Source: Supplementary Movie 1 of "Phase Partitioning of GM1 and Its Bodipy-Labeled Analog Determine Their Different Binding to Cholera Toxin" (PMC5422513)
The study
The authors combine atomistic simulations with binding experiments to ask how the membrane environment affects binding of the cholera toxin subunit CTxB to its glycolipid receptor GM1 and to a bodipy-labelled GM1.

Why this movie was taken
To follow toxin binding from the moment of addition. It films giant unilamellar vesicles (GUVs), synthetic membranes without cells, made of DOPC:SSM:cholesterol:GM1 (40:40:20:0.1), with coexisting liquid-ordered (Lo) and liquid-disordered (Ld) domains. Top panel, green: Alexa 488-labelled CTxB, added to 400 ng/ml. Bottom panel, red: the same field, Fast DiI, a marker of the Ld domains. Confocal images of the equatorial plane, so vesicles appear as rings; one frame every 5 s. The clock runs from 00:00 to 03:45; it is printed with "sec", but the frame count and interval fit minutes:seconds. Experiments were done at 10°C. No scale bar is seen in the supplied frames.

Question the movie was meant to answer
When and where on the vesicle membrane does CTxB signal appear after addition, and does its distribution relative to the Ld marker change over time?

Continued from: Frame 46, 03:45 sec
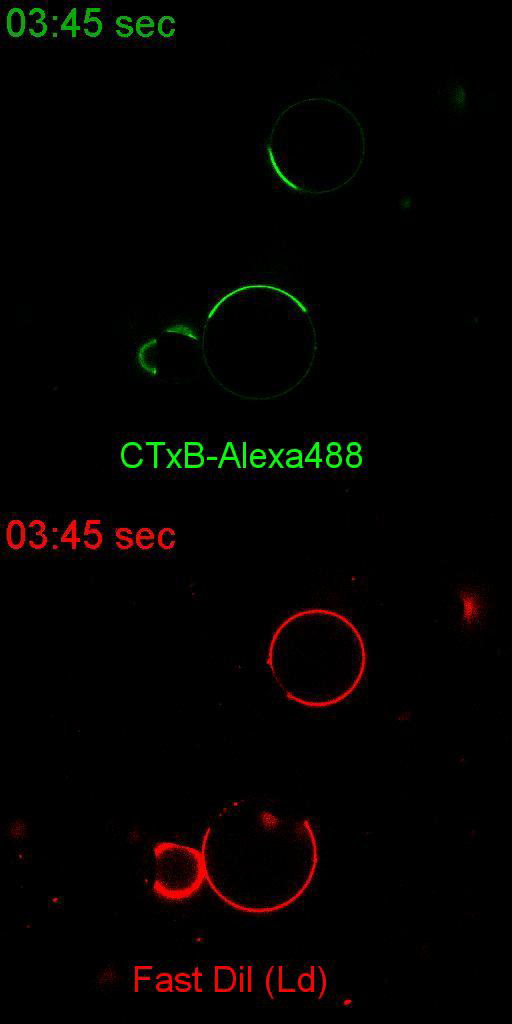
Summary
These cell-free vesicles have membranes already separated into two phases: Lo, rich in sphingomyelin and cholesterol, and DOPC-rich Ld, marked by Fast DiI. CTxB is a pentamer whose binding to several GM1 at once is positively cooperative and raises its avidity (PMC4829222). Before toxin arrives, Fast DiI shows Ld arcs with Lo gaps, while CTxB shows at most barely detectable traces. The addition label appears at 35 s. At 50 s a faint haze of free toxin fills the solution but not the vesicle interiors, and CTxB clearly labels Lo and, much more weakly, Ld. Both rise steeply to about 60 s as the haze fades; Ld peaks at about 65–75 s. After that Lo holds on the lower vesicle and rises slowly on the upper one until about 125 s, while Ld fades by about 40% on both by 225 s. Slowing probably reflects falling local toxin, filling of accessible GM1, or both. The lower vesicle keeps a long Lo arc. The upper vesicle's arc turns by about 80° and becomes shorter overall, reversing at times, most likely because its domain rolls through the optical plane. Enclosed vesicles stay unlabelled.

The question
Partly answered. CTxB first appears clearly at 50 s, 15 s after the label, mainly where Fast DiI is absent. The 50 and 75 s frames show this best. Weak Ld labelling is probably real binding, since equally bright Ld membrane gave no comparable signal at 0 s. The distribution does change over time, toward Lo: the Lo signal is about four to five times the Ld signal at 65–70 s and about eight to eleven times by 225 s. No spread from Lo to Ld is seen; the lower vesicle is the clearest case. These ratios are display values and only approximate. The upper vesicle and small neighbour show partly filled Fast DiI gaps, which section changes could explain. Delivery limits the timing. In the companion movie of cell-derived vesicles, CTxB instead climbs gradually for over a minute and labels Fast DiI-rich membrane as well. The movie cannot separate GM1 enrichment in Lo from better receptor recognition there.

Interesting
1. Toxin signal on Ld falls while Lo holds. Simple bleaching should dim both in proportion, and steady late Fast DiI argues against defocus. Toxin may detach from Ld, where fewer GM1 may hold each pentamer, or diffuse into Lo; the lower Lo arc shows no matching gain (moderate confidence in the trend, low in the cause). Bleaching a patch of Ld and washing out free toxin would separate these.

2. Vesicles enclosed in the lower large one show Fast DiI but no detectable CTxB, even while the host is labelled. The free-toxin haze also stops at the outer bilayer, so it probably blocks toxin (fairly confident), although inner membranes could lack GM1. Rupturing the host with toxin present would test this.

3. The upper vesicle's Lo arc spans about 110° of its outline at 50 s and 60° at 225 s, while the lower vesicle's changes little after 60 s. Rotation is likely (moderate confidence), but slow domain remodelling remains possible. Three-dimensional time-lapse of domain area, with and without toxin, would decide.

4. Fast DiI specks recur along the lower vesicle's Lo arc, before and after addition, without a seen merger with Ld. They could be small Ld islands or docked particles (low confidence). Fast imaging of the vesicle cap, plus washing, would distinguish these.

